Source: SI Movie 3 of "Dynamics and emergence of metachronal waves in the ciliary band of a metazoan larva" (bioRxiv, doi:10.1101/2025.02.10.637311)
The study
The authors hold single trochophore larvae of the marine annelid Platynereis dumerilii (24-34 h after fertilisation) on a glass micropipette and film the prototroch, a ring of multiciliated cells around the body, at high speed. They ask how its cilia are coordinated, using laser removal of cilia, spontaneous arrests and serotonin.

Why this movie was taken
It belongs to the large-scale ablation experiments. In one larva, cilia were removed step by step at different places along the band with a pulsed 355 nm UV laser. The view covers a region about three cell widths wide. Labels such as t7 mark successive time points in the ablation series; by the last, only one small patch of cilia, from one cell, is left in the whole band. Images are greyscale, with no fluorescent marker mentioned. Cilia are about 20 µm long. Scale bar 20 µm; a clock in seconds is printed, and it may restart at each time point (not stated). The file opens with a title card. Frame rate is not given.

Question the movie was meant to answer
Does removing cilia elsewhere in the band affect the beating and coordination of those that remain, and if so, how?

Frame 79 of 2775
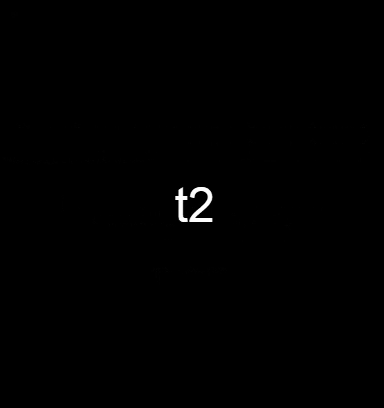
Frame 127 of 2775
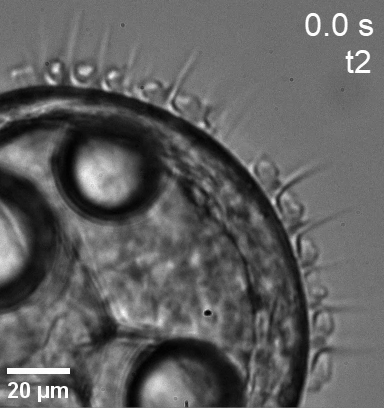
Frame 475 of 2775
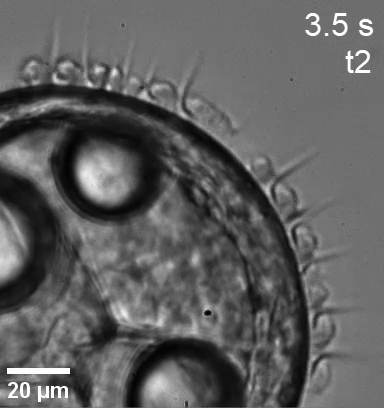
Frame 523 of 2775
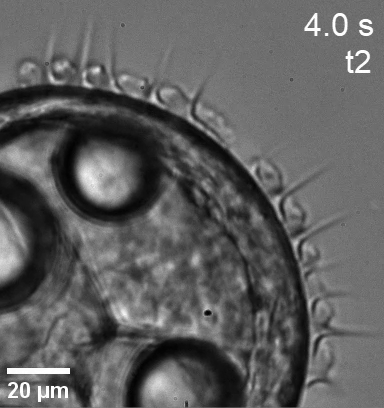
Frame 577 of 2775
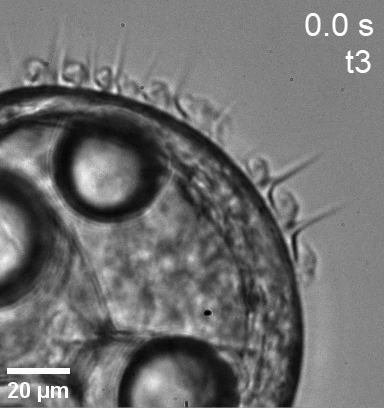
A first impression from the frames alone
Waves crowd and are then dropped at a border between two groups beating at unequal rates. Recovery loops beside this break crowd to about 5-6 µm at 1.4 s and again at 3.5 s. By 4.0 s the stretch holds about one fewer wave, while the patch beyond the gap stays regular. The two groups differ by about 1.2 Hz, the largest difference in view. Inference: each probable cell keeps its own rhythm, phase builds up at the border, and a cycle is dropped there. A recurring defect pinned to a cell border would mean the metachronal wave is assembled cell by cell. The break is not proven to be a cell border, and cilia removed before t2 could have weakened the locking.

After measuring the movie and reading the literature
Ciliary waves skip at borders between cells
In a worm larva's swimming band, waves are dropped where cells beating at different rates meet, and in one of two faster upstream cells measured the waves also bunched up near the border before one was lost.

Two limits come first. The idea that one cell drags on its neighbour rests on one cell in one larva and one ablation, and the only other testable upstream cell, in Movie 2, did not show it.

The prototroch of Platynereis is a ring of multiciliated cells, each carrying its own wave. The reader saw waves crowd near a narrow break at t2 and then lose one. That is there. The break lies between patches C and D and matches a cell boundary drawn in the authors' Fig. 4C. Waves run from D toward C, and D is faster: 10.80 against 9.57 Hz at the main peaks, 0.9 Hz averaged over the clip.

Kept frames are 20 per second and the beat is near 10 Hz, so I used spatial phase; on Movie 1 the procedure recovers full-rate frequencies to about 0.1 Hz. At t2 a cycle is lost at the break at about 1.4, 2.6 and 3.7 s. The net count is 3 in 11 of 18 analysis settings and 2-4 in all; A|B slips with the opposite sign, as its opposite rate step predicts. Before 2 of 3 slip times D's waves shorten beside the break, to 6.9 and then 5.8 µm, and D's wave count falls by about one.

Slips at borders are ordinary. In intact Movie 1, 2 of 2 defects lie at borders; in Movie 2 before ablation, 2 of 3 borders slip. They follow from the paper's result that phase is locked within but not between cells (Fig. 2), and the reader's 'assembled cell by cell' is its headline.

What the paper does not describe is the crowding. It occurs at both time points with C present, and at t3 the lost wave lies inside D. With C gone at t4, D's wave count is steady: sd 0.05 against 0.29 and 0.32. This could mean that C weakly holds back D's edge. But D's rate and wavelength changed at t4 too, overlap of cilia in projection is not excluded, the inner band at t3 places some defects in C instead, and in Movie 2 an upstream cell gained 3.25 cycles before ablation, and its remaining piece 7.3 after, without crowding. Cause and mechanism are untested.

Volvox has recurrent full-cycle slips between two frequency groups with a mixed zone. I rate this a new case of a known kind. The deciding test is full-rate kymographs of several faster upstream cells before and after ablating only the downstream neighbour.

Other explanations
1) Uncoupled cells with passive phase drift, as the paper states: fits the slips at C|D, A|B, Movie 1 and Movie 2, and the absence of crowding in Movie 2. Does not by itself give shortening and resetting inside D. As the full account, with crowding due to optics, noise or D's own dynamics: about 40%.
2) Overlap in projection (C's cilia, or the other cell of the stacked pair, over D's end): would also vanish when C is ablated. Against: loops crowd in single frames and D's stripes stay continuous as they bend. Not excluded; about 20%, overlapping with rival 1.
3) A shared rate dip: A, B, C and D all slow within about 0.6-1.4 s at t2 and may have triggered the 1.4 s release; no such dip was seen at 3.7 s or at t3. About 15% as the sole cause.
4) D's own irregularity, settled by its rate change at t4 rather than by loss of C: cannot be separated with one ablation. About 20%, within rival 1.
5) Aliasing, repeated frames or splice: rejected.
6) Earlier ablation weakened locking: not needed for slips, which occur in an intact larva; not tested for crowding.

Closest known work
Source preprint 10.1101/2025.02.10.637311 (opened): same larva and border; reports drift without locking across cell borders. Slips follow from that and are not new.
PMC4528573, Volvox (opened), nearest outside work: recurrent full-cycle slips at a fixed region between two groups at different rates, with an intermediate zone mixing both. Differs in organism, in separate somatic cells without contact, and in having no neighbour removal.
PMC9940908, zebrafish nose (opened): frequency patches, and indirect evidence that coherence crosses cell borders; no slips mapped to a border.
PMC6097603 and PMC5531833: seen in searches only, not opened.
Left as new: crowding and release inside one upstream prototroch cell, seen three times in one cell and not in the one other testable cell.

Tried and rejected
Temporal spectra alone (20 fps aliases a 10 Hz beat). Cilium-stalk band: low-frequency aliases or unclear peaks in several patches. Dislocations in low-signal zones (45-60°, ablated stretches): many paired false ones, ignored. Inner radial band: noisy, adds defects in B and C. Movie 2 full-radius phase at 14-44°: false jumps at two whole-band events, so outer rows were used; the choice matters, since full radius gives sd 0.21 there. Movie 2 after ablation: 14-44° spans the cut, so only the 14-20° piece was used. Movie 2 at 77°: the upstream cell lies at the frame edge, so crowding could not be tested. Movie 1 lasts 1 s, too short for a crowding cycle.

